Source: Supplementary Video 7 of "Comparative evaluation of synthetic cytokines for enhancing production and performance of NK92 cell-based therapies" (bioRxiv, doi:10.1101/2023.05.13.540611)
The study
The authors engineer the human natural killer-like cell line NK92 to express one of several synthetic cytokines, either membrane-bound or soluble, and compare the growth of these cells and their activity against tumour cells.

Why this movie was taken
It is one of a series of co-culture assays, one per NK92 line, with K562-only and empty-backbone controls filmed separately. Here NK92 carry membrane-bound IL15 (mbIL15, IL15 fused to IL15Rα) and were kept without IL2 for 1 day before being mixed with K562 human tumour cells at about 3 NK92 per K562. K562 express mScarlet-I (presumably red), NK92 express miRFP720, imaged in a far-red channel (presumably green), and DAPI in the medium (presumably blue) marks dead cells; the display colours are not stated. Single panel, 10x objective, widefield. The methods give one image every 5 min for 4 h; the file has 25 frames, so probably about 10 min apart. The clock is printed at top right. No scale bar is visible. The white boxes are not explained.

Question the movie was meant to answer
What happens to the K562 and NK92 cells during 4 h of co-culture, and does the state of the K562 cells change, when and where?

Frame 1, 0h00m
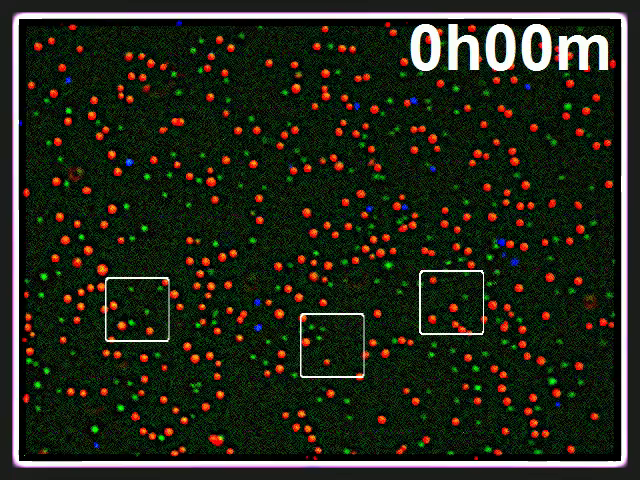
This co-culture pits a killer line against a target it readily recognises. K562 leukaemia cells carry almost no MHC class I and, in other work, display ligands for activating receptors such as NKp30 and NKG2D. NK92 normally crawl until they touch such a target, form an immune synapse and release perforin and granzymes. A killed K562 should eventually lose membrane integrity, admitting DAPI and leaking mScarlet-I. Parental NK92 depend on IL2; here mbIL15 should replace it, signalling through IL2Rβ/γc to JAK-STAT5 on the same cell or a neighbour, and so sustain survival and cytotoxicity after a day without IL2. The movie tests that killing capacity.

At the start, the K562 population is largely intact: well over two hundred round, mScarlet-I-bright cells lie dispersed, mostly singly or in small groups. The smaller miRFP720-positive NK92 are scattered among them, some already close to targets, though proximity alone does not show a synapse. About as many NK92 as K562 or fewer are visible, short of the 3:1 mix, probably because many are dim, out of focus or not yet settled. Only about fifteen cells are DAPI-positive. Nearly all lack obvious mScarlet-I, so their identity is uncertain, and they probably represent death before imaging, the baseline for later killing.

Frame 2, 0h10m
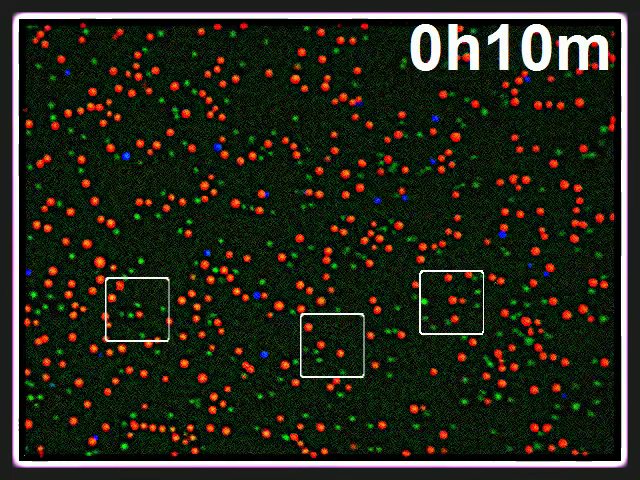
The NK92 and K562 are still settling, so contact opportunities are growing before any killing can be detected. More K562 come into view (from about 270 to 310), still round and mScarlet-I-bright, and DAPI-positive cells rise with them from about fifteen to nearly twenty. This is probably arrival of cells at the focal plane rather than death: in the K562-only film, where no killer is present, intact cells appear at least as fast.

Several of the dead cells keep their arrangement apart from a small shared shift, probably of the stage, whereas most live cells of both types have new neighbours. Non-adherent K562 are probably being carried by medium or rolling as they settle. NK92 probably add active crawling, though at this interval individuals cannot be followed reliably. Several NK92 now lie against K562, but whether these are synapses is unclear. Little killing is expected this early: in other work, a cytotoxic hit needs adhesion and granule polarisation first, and membrane failure often lags granzyme-induced apoptosis.

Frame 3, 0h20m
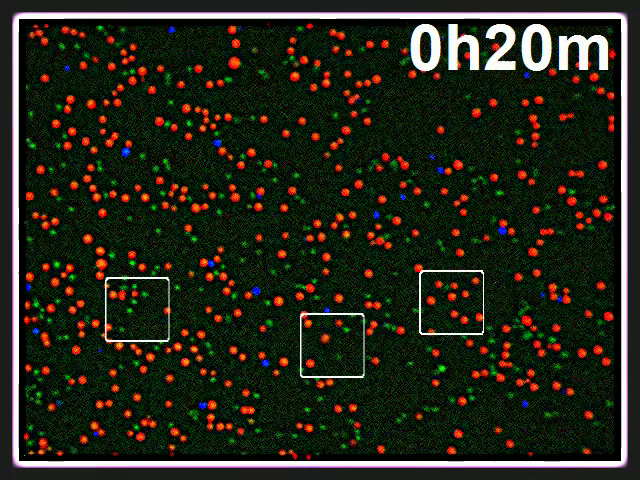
The K562 targets are still arriving and being redistributed rather than visibly killed. They remain round and mScarlet-I-bright, and more are in view than at the start (about 340 against 270), although the upper right now looks thin. That thinning looks like transport, because no matching patch of DAPI-positive cells has appeared there.

DAPI-positive cells have reached a little over twenty, up from about fifteen. They lack mScarlet-I and several are at new positions, so they are probably older corpses settling or drifting in with the live cells. Several others hold their places, probably stuck to the substrate. One still has the K562 that touched it ten minutes ago, and a second now lies against it, so some contacts can outlast the general movement.

NK92 lie in loose groups among K562, most clearly toward the lower right. This may reflect homotypic clumping, target engagement or settling. Any synapses formed now could still be in the lag before membrane failure, so the lack of dye-positive K562 says little yet about mbIL15-supported killing.

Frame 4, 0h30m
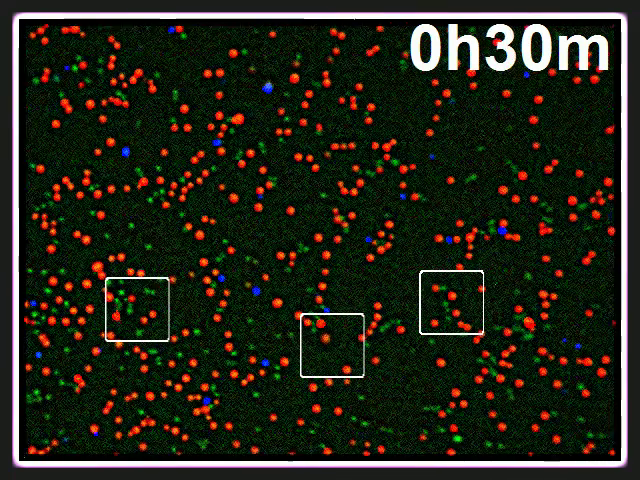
The co-culture is still in its contact phase: NK92 are meeting K562, but killing cannot yet be measured. K562 in view level off at about 340, suggesting that settling is nearly complete. DAPI-positive cells hold at about twenty, almost all without mScarlet-I, while K562 stay round and change neighbours. One large DAPI-positive cell is new in the upper centre, with a paler middle that may be residual or overlapping fluorescence. It is K562-sized and could be an early kill, but no NK92 clearly touches it, and a dead cell could equally have drifted in. Several dead cells elsewhere have held their positions, as before.

NK92 now form short chains and clusters beside K562, including within the left and right boxed regions. In the right box, one NK92 lies directly against a single K562. In the left one, NK92 were also grouped with K562 ten minutes ago, so local association may be outlasting the general mixing. An irregular K562 there is DAPI-negative; it could be stressed, or simply two overlapping cells. If synapses are forming, granule delivery would probably precede detectable membrane failure.

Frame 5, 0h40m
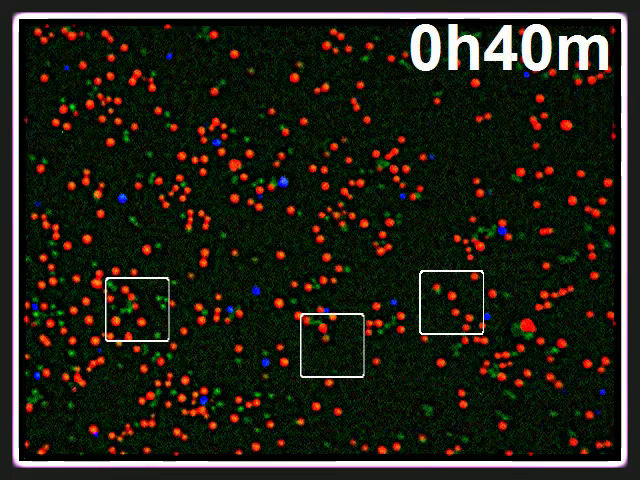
NK92 and K562 are sorting into two mobility classes, held and loose, but there is still no rise in killing. DAPI-positive cells stay a little over twenty. Several that were new in position seem to be older dead cells carried the same way, down the field and faster through the middle than at the left edge, which points to medium flow. The large pale-centred dead cell probably moved this way too, which weakens my earlier suggestion of an early kill.

Other cells stay put, including dead cells, NK92 with K562 at the top of the middle box, NK92 beside a dead cell to the right, and the NK92-K562 pair in the right box. Their persistence against the flow suggests adhesion, but K562 filmed without NK92 come to rest over the same period, so much of it is probably settling onto the substrate rather than cytotoxic conjugation. Fewer NK92 are now in view, probably because loose ones are carried off or out of focus.

The strongest candidate for a hit is right of the right-hand box: a K562 group beside NK92 now appears as one larger, brighter mScarlet-I mass. It is DAPI-negative, so it may be a target swelling before membrane rupture, or just overlapping cells.

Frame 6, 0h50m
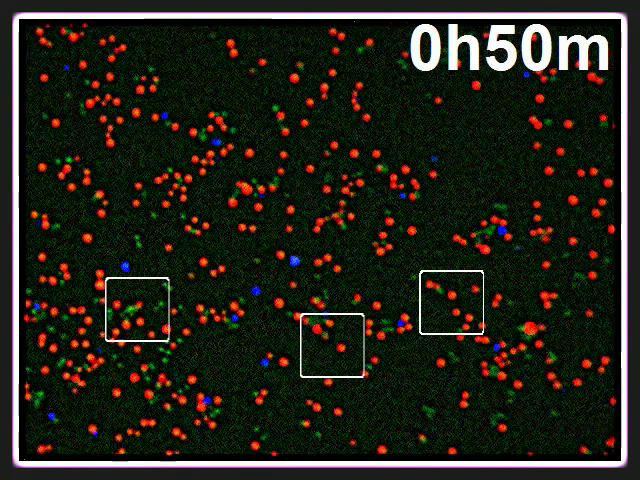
The NK92 population in view is thinning to those that lie beside K562, while killing remains undetected. About 230 NK92 were visible at 0h20m and about 145 are now, yet the number next to a K562 has stayed near sixty since 0h30m. Unattached NK92 are therefore probably carried away or out of focus, although some dimming of miRFP720 may hide others.

Anchored groups seem to keep cells that flow would remove. Beside a small stationary dead cell in the upper middle, an enlarged K562 and other targets adjoin NK92; K562 around the dead cell right of centre are more closely packed with NK92; and the right-box pair persists. Adhesion molecules such as LFA-1 binding ICAM-1 probably help, but passive trapping, substrate attachment and homotypic clumping could contribute.

DAPI-positive cells remain at about twenty. Those at new positions, including the large pale-centred one, fit continued drift down the field, so they are probably not fresh kills. The large mScarlet-I mass right of the right box has barely moved and stays DAPI-negative. Its persistence makes a passing overlap less likely, but it could be one large K562 or stuck cells, and its retained mScarlet-I gives no sign of rupture.

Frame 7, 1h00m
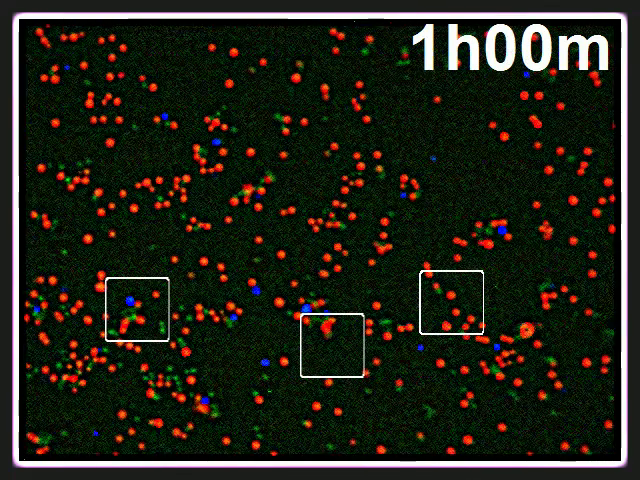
The mixed NK92-K562 aggregates are tightening while unattached cells keep leaving, but no new death is clear. About half of the NK92 still in view now lie beside a K562, twice what random placement would give, although their absolute number has not grown. DAPI-positive cells still number about twenty. The dead cell now among NK92 in the left box fits an older corpse carried down the field. The one beside the group at the top of the middle box is probably the large pale-centred corpse, perhaps caught there.

The first K562 shape changes to watch are now at NK92 contacts. In the left box, K562 press against the central NK92 as an elongated mass, probably adjoining cells. Near the stationary dead cell below it, K562 look larger and ragged. Right of the right box, the large K562 mass now has a bright mScarlet-I rim and a dimmer centre, suggesting swelling or vacuolation, or an overlying cell or focus change.

All three lack clear DAPI and retain mScarlet-I, so none has demonstrably ruptured. Early granzyme-driven damage is possible, but unproven.

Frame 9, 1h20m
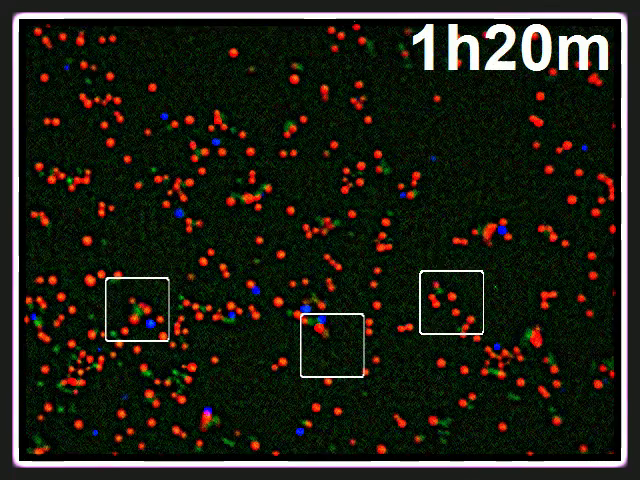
The right box now gives a credible early kill: the K562 held by one NK92 since 0h30m takes on a faint DAPI tint, detectable by 1h10m, with mScarlet-I undiminished. The tint lies within one stationary cell, so perforin/granzyme damage has probably made its membrane slightly leaky before the cytosolic protein can escape; in CD19-CAR-NK92, killing depends largely on perforin (PMC10361870). In the aggregate below the left box, the ragged K562 next to the dead cell shows overlap from 1h10m with NK92 alongside. There the corpse has shifted onto it, so dye uptake is less secure.

At the top of the middle box, a DAPI-positive cell brightens against a K562, but it was already bright in the same place from 0h20m to 0h40m, so it is an older corpse returning to focus. The corpse in the left box slid past its NK92-K562 group, so it was not caught there. The large K562 right of the right box has a deeper central hole at 1h10m, then looks irregular and filled beside NK92, so the cavity is not fixed. Unattached NK92 keep disappearing from view, and total DAPI-positive cells have not risen.

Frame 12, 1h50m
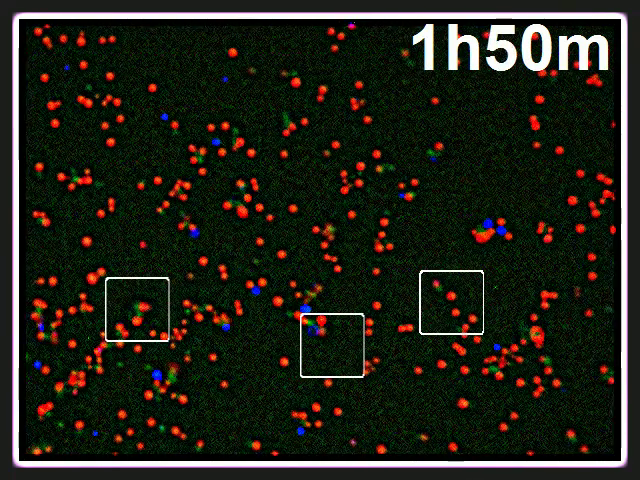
The NK92-K562 aggregates yield another kill candidate, but death remains local. In the anchored group right of centre, a second DAPI-positive cell appears at 1h30m against the K562 mass and NK92, beside the older corpse, and stays there through 1h50m. No matching corpse was visible just upstream, so a cell may have lost membrane integrity in place; its lack of mScarlet-I leaves its identity open, an NK92 included, and capture of a corpse remains possible.

The K562 in the right box holds its position beside its NK92 and its tint deepens while neighbours leave, which fits a slowly permeabilised target. Low in the field, a small, dimmer K562 that had NK92 near it at 0h20m, but none visible now, also begins to take up DAPI. The overlap below the left box is gone by 1h30m with its whole group, apparently carried away. The corpse from the left box drifted down and lodged against another NK92 group, where one K562 looks dim and diffuse, from leakage or defocus. The large K562 right of the right box shows a central hole again at 1h50m. DAPI-positive cells still number little over twenty.

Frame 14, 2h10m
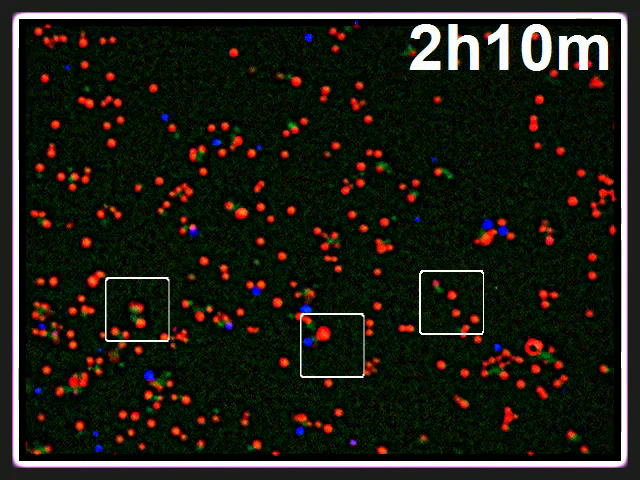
K562 cells at NK92 contacts are now changing shape while their membranes still exclude DAPI. At the top of the middle box, a K562 beside NK92 and a dead cell becomes one larger, smoothly round cell, bright with mScarlet-I. It has probably swollen as ion and water control failed, although two K562 overlapping could look alike. Right of the right box, the hole in the large K562 narrows at 2h00m and is a clear ring at 2h10m, with NK92 alongside. Its centre then lacks miRFP720, so an overlying NK92 does not explain it; a large vacuole, an unlabelled cell lying in or on it, or a curved group of cells fits better.

Dye entry continues in single cells. The small K562 low in the field crosses abruptly from tinted to strongly DAPI-positive between 2h00m and 2h10m, with mScarlet-I down by nearly a third since 1h20m, as expected once the membrane fails. No NK92 touches it, so spontaneous death is possible. The tinted K562 in the right box and both dead cells right of centre stay put. The DAPI-positive total is about two dozen, so killing is still sparse.

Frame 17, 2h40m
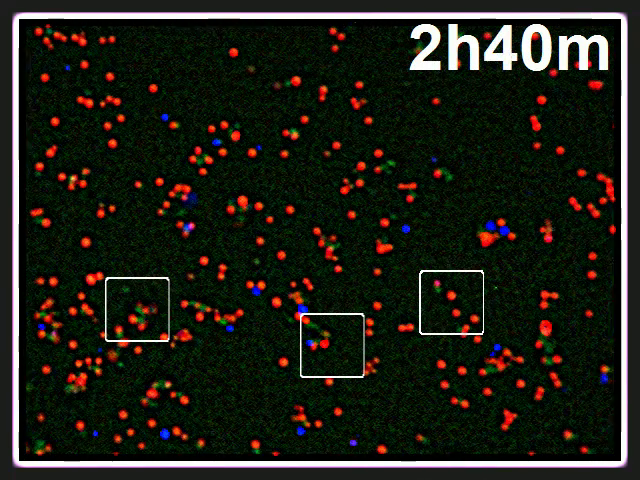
NK92-contacted K562 keep remodelling, and some swollen shapes now reverse. In the middle box, the large round target becomes irregular by 2h30m; by 2h40m a smaller, bright, DAPI-negative K562 lies there, with another small mScarlet-I body against the dead cell and NK92 alongside. It may have shrunk or fragmented, as in apoptosis, but two overlapping K562 could simply have separated, which weakens my swelling interpretation. The ringed K562 also fills in and elongates beside NK92, with only a small pale centre left, so its cavity may have collapsed or the cell reoriented.

Around the left-box NK92, K562 become ragged and partly dim without clear DAPI, suggesting blebbing, leakage or defocus. At the far right edge, a DAPI-positive cell appears beside an NK92-K562 contact at 2h30m and remains; a dim, diffuse mScarlet-I cell lay close by ten minutes before, so this may be a kill in place. Gradual dye entry spreads slightly: the right-box K562 deepens, a K562 right of the anchored group is clearly tinted, and one touching NK92 toward the lower left is beginning to be. The small K562 low in the field has lost about half its mScarlet-I. The total is about two dozen.

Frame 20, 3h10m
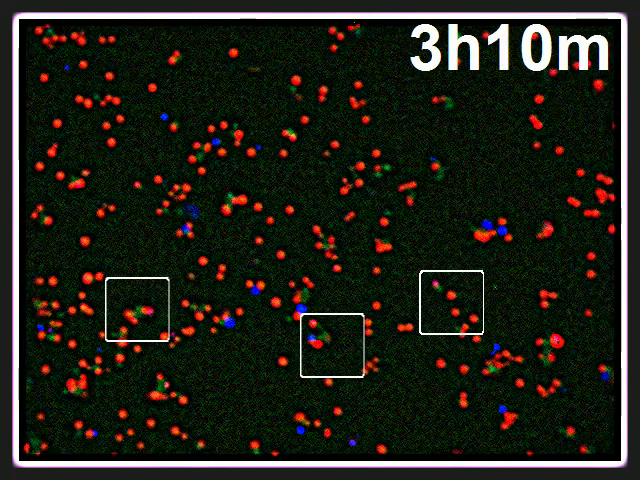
Killing now looks like a slow, multi-site process, mostly at NK92 contacts: several K562 take on a DAPI tint while keeping mScarlet-I, as expected if their membranes leak gradually. To the right of the anchored group, the tinted K562 of 2h40m becomes part of a larger tinted mass by 3h10m, perhaps by swelling or pressing against a neighbour. In the left box, the ragged K562 become a compact elongated group whose far end is tinted from 3h00m, which favours damage over defocus alone. The upper K562 in the middle box is tinted from 3h00m to a similar degree, as a separate round cell. Toward the lower left, the K562 touching NK92 deepens. The formerly ringed K562 rounds up from 3h00m, with a faint tint, NK92 still nearby.

Overlying debris could mimic any single case, but the tinted K562 now number about ten. The right box keeps its K562-NK92 pair, with more dye, while a corpse merely drifts through. The small K562 low in the field is mostly DAPI-positive, its mScarlet-I nearly lost. Strongly DAPI-positive cells have not clearly increased, and most K562 remain intact. NK92 are still making contacts: one appears beside a previously isolated K562 near the top.

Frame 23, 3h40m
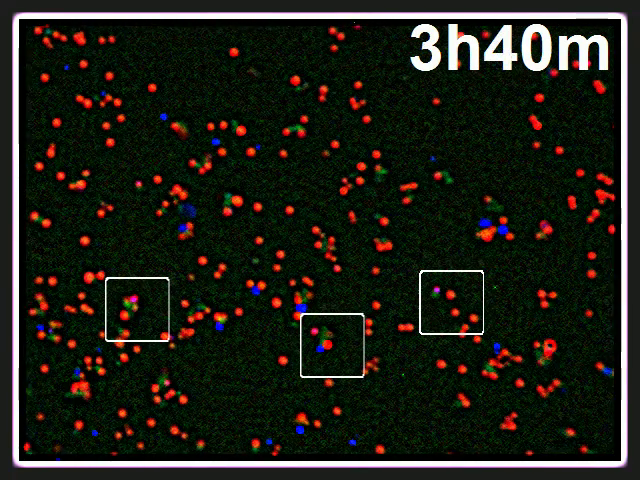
K562 killing is deepening at sites already marked by dye entry. In the left box, the tinted K562 turns abruptly strongly DAPI-positive between 3h30m and 3h40m, still holding mScarlet-I, while the group pivots around its NK92. The upper K562 in the middle box keeps a steady tint. The right-box K562, with NK92 against it, shifts further toward DAPI as mScarlet-I begins to weaken. These in-place changes fit perforin/granzyme damage followed by membrane failure, and make overlying corpses unlikely. The small K562 low in the field goes furthest: its mScarlet-I reaches background by 3h20m, completing the passage from intact cell to DAPI-only corpse in under two hours of dye entry.

The ringed K562 needs care: its hole reopens without DAPI at 3h20m, closes at 3h30m and reopens at 3h40m, so the centre at 3h10m was not a dye-filled body. In the upper left, a K562 beside an NK92 becomes dim and smeared at 3h40m, either leaking or moving out of focus. A faintly tinted K562 without visible NK92, between the middle and right boxes, shows that some damage may be spontaneous. Strongly DAPI-positive cells remain under twenty; including tinted K562 the total is nearer thirty, and most K562 stay intact.

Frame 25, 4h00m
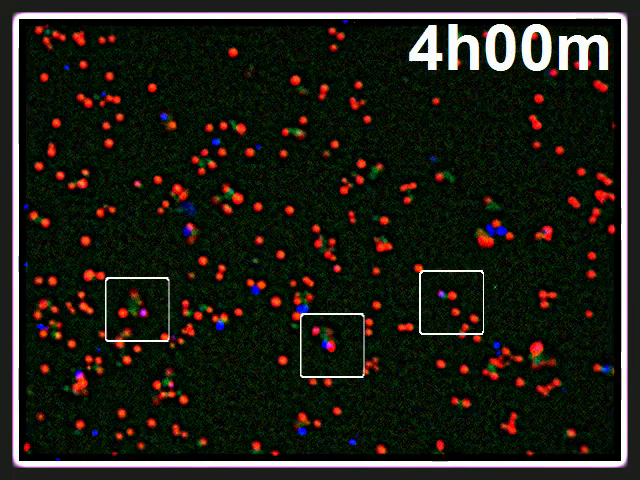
At the end of the assay, dye has entered about ten K562, some 5% of those in view, and all DAPI-positive cells number about 34, up from about 20 at 1h20m. The increase is almost all in mScarlet-I-bearing cells. In the right box, the tinted K562 shrinks, loses more mScarlet-I and becomes mostly DAPI-positive, consistent with a leaky membrane now releasing cytosol. In the left box, the strongly tinted K562 swings around its NK92 but keeps its dye as the group loosens. The mass right of the anchored group also stays tinted.

The ringed K562 still has a hole at 3h50m; by 4h00m a bright, faintly tinted round body lies beside ragged mScarlet-I material and NK92, possibly after collapse or fragmentation. In the middle box, the lower K562 gains DAPI overlap just as the adjacent corpse moves onto it, so dye uptake is unproven. The smeared upper-left K562 becomes compact again, making motion or defocus likelier than leakage.

Most K562 remain intact. The NK92 thus appear cytotoxic but slow here: K562 filmed alone show almost no such overlap, but empty-backbone NK92 produce about as much, so this field shows no clear gain from mbIL15.

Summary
NK92 must touch a K562 target before they can kill it, probably by delivering perforin and granzymes; mbIL15 should sustain that ability without IL2. From 0h00m to 0h30m cells settle: K562 in view rise from about 270 to 340 and DAPI-positive cells from about 15 to 20, almost all without mScarlet-I. Medium flow then carries loose cells past held ones, fading by about 1h20m. NK92 in view fall from about 230 to 60 by 2h00m, while the share lying beside K562 rises from a fifth to about two thirds. In the right box, an NK92 holds one K562 from 0h30m; that K562 is DAPI-tinted by 1h10m, deepens steadily, and is shrunken and mostly DAPI-positive at 4h00m. Other K562 take up dye from 2h00m, mostly after 3h00m. This fits contact, damage and gradual membrane failure. Most K562 still exclude DAPI at 4h00m.

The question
The movie answers this partly. About ten K562, some 5%, go from DAPI-negative to DAPI-positive, and the DAPI-positive total rises from about 20 (until 1h40m) to about 34. The right box shows this best (1h10m to 4h00m), then the left box (3h00m to 4h00m) and the upper K562 in the middle box (from 3h00m); the lower one there is confused by a corpse. Between 2h50m and 3h50m over half the tinted K562 lie beside NK92, against about a third of all K562. One K562 low in the field passes from intact to DAPI-only (1h30m to 3h20m) without visible NK92 contact, so some death may be spontaneous. K562 in view fall to about 230, but they also fall without NK92, so that is not a measure of killing.

The control films place this. K562 alone gain at most three dye-tinted cells. Empty-backbone NK92 give about as many tinted K562 as mbIL15 NK92, whereas mbIL2 NK92 raise DAPI-positive cells from about 12 to 170. NK92 are therefore the likely cause here, but an mbIL15 benefit is not visible in this field over 4 h. These are single fields with different numbers of visible NK92; synapses and granules are not seen.

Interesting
Dye entry long precedes loss of cytosol: the right-box K562 holds both DAPI and mScarlet-I for nearly three hours, and the low-field K562 for nearly two. Some cells also jump from faint to strong DAPI within ten minutes (low field at 2h10m, left box at 3h40m). Small lesions, membrane repair and then late-apoptotic rupture could explain it. I am confident of the overlap, not the mechanism. Test with a caspase reporter, dyes of graded size and perforin inhibition.

Encounter may limit killing. Only about 35 NK92 lie beside K562 at 4h00m here, against about 100 in the mbIL2 film, and many single K562 persist untouched. But dye-positive K562 per contact also look fewer, so lytic capacity may differ too. Confidence is low to moderate, because dim or defocused NK92 are missed. Test by gently centrifuging equal numbers together and tracking contacts without flow.

The large K562 mass right of the right box shows a hole at 1h00m to 1h10m, 1h50m to 2h30m, 3h20m and 3h40m to 3h50m, closing in between. Such repeated opening suits a tumbling cup-shaped cell or curved group, or a cell-in-cell structure, better than one growing vacuole. Confidence is low. Confocal stacks with membrane and endolysosomal dyes would separate these.

